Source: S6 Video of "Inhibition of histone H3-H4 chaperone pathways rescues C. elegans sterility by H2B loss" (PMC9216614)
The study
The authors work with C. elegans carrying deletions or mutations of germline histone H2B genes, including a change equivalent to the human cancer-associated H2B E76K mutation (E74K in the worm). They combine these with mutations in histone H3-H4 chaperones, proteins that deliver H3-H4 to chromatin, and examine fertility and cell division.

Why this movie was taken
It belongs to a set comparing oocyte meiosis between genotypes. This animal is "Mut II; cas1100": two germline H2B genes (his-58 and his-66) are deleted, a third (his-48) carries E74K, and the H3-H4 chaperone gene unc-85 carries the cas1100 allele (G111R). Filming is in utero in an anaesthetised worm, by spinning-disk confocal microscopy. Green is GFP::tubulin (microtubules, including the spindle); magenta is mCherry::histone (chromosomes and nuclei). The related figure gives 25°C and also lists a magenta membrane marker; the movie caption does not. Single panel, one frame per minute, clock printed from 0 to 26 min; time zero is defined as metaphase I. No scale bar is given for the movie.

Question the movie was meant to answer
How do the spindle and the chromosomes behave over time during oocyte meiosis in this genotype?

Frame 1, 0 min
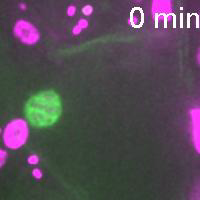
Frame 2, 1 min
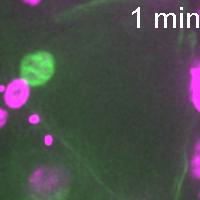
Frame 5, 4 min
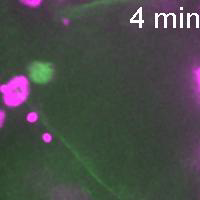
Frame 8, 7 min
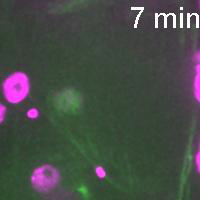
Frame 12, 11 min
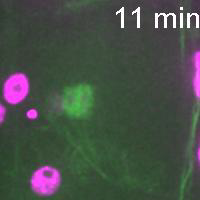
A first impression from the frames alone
Chromatin of an H2B-compromised oocyte divides into two groups twice and ends as one maternal nucleus. Seen: the histone signal flanks the tubulin on two sides at 5-6 min and again at 17-18 min. One smooth, enlarging nucleus and two cortical patches remain at the end. Knowledge: loss of germline H2B plus a weakened H2B-H4 contact would be expected to compromise chromosome structure. As stated in the earlier summary, the Mut II movie without cas1100 shows scattered chromatin. Inference: the unc-85 mutation may suppress that defect. UNC-85 is an H3-H4 chaperone, so less H3-H4 delivery might rebalance histone stoichiometry or leave a less stressed chromatin state. This is one animal with faint chromatin signal.

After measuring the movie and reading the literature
Chaperone mutation restores egg divisions in histone-mutant worms
In this one worm egg with weakened histone H2B and a mutated H3-H4 chaperone, the chromosomes separate twice and end as one visible egg nucleus plus two small cast-off patches, which is the rescue that the paper itself reports and counts.

A worm oocyte should divide its chromosomes twice, discard one set each time in a polar body, and keep one egg nucleus. Here two germline H2B genes are deleted, a third carries E74K, and the H3-H4 chaperone UNC-85 is mutated.

What is seen, in one of one oocyte. At 4-6 min weak histone caps flank the shrinking spindle; the magenta is nearly as strong in the middle, so this step rests on the images as much as on the profile. One patch then stays at the cortex while a second spindle forms inward. At 17-19 min chromatin again lies on both sides of the tubulin, this time where tubulin is near background. The inner mass grows as one smooth body from 438 to 1,734 pixels between 20 and 25 min; growth at 26 min is not shown (replacing clipped areas). Two cortical patches remain. No convincing extra body was found. Implanted blobs as bright as the dimmer polar body were nearly always recovered, but those at half that brightness almost never, and other planes were not filmed.

The other movies fit, one oocyte per panel: wild type, Mut I and the suppressed triple knockout end with one nucleus, while Mut II and the unsuppressed triple knockout do not complete both divisions normally.

What is not shown here is cause. Up to 13 of 46 Mut II oocytes escape the drawn defect, so one normal oocyte proves little. The genotype claim rests on Fig 5E: reconstructed counts are 14/19 normal with cas1100 against 13/46 without (p=0.001). Rescue is partial: Mut I scores 31/32 (p=0.02), and lethality stays near 30%.

The mechanism, less H3-H4 on chromatin balancing poor H2B, is inferred for this strain. The supporting measurements I viewed were made in the triple knockout with cas1100: lower nuclear H3, chromatin H3 and H4, plus rescue by loss of H3-H4 but not H2A-H2B chaperones. H4 in the unsuppressed triple knockout did not differ from wild type, and the quadruple H2B mutant is not rescued.

All of this is the authors' own result. The S6 caption and text say meiosis II was recovered, and Fig 5E row 3 very probably shows this oocyte with both polar bodies outlined. The nearest other paper opened studies H2B E76K in human cells without meiosis. The observation stands, the inference is sound for the genotype but not from this animal alone, and nothing essential is new.

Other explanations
(1) This particular oocyte would have been normal anyway. For: up to 13/46 Mut II oocytes lack the drawn defect, and the movie is n=1. Against: applies to this oocyte, not to the genotype counts. About 30% for this oocyte (inference). (2) Extra chromatin is present but dim or out of plane. For: single plane; bodies of 12 levels were almost never recovered and 16 levels in 36-82% of trials; the reporter is tagged H3 in a background expected to load less H3. Against: bodies as bright as the dimmer polar body would be found, and lethality falls. About 12%. (3) Tubulin bleed-through or colour compression makes the flanks. For: at anaphase I magenta is nearly as high in the middle as at the ends. Against: at 17-18 min and later the histone lies where tubulin is at background. Under 3% for anaphase II and the nucleus, about 10% for the anaphase I caps. (4) Strain background rather than UNC-85. Against: asfl-1 acts alike in Mut II, and unc-85 RNAi rescues 3KO. About 5%.

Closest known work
PMC9216614 (source; opened): same genotype, very probably the same oocyte, same claim and same proposed mechanism, with counts; nothing essential is left as new. PMC7949156 (opened, passages): same H2B E76K change in human cells, weaker H2B-H3/H4 association and altered H2A-H2B chaperone binding; differs in having no meiosis and, in the passages read, no suppression by H3-H4 chaperone loss. PMC11039323 (abstract only): unc-85 and lifespan, no H2B. PMC10329006 (abstract only): oocyte chromosome tracking, no histone mutants.

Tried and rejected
First nucleus areas were clipped at the box edge and are replaced by a check. Bleed-through: rejected for anaphase II, not fully for anaphase I. Extra fragments: none convincing, with measured sensitivity limits. Comparing chromatin brightness between genotypes: not attempted, since display scaling and image size differ between movies. S5 per-frame blob counts are threshold-dependent and include objects at the frame edge, so no fragment number is claimed.

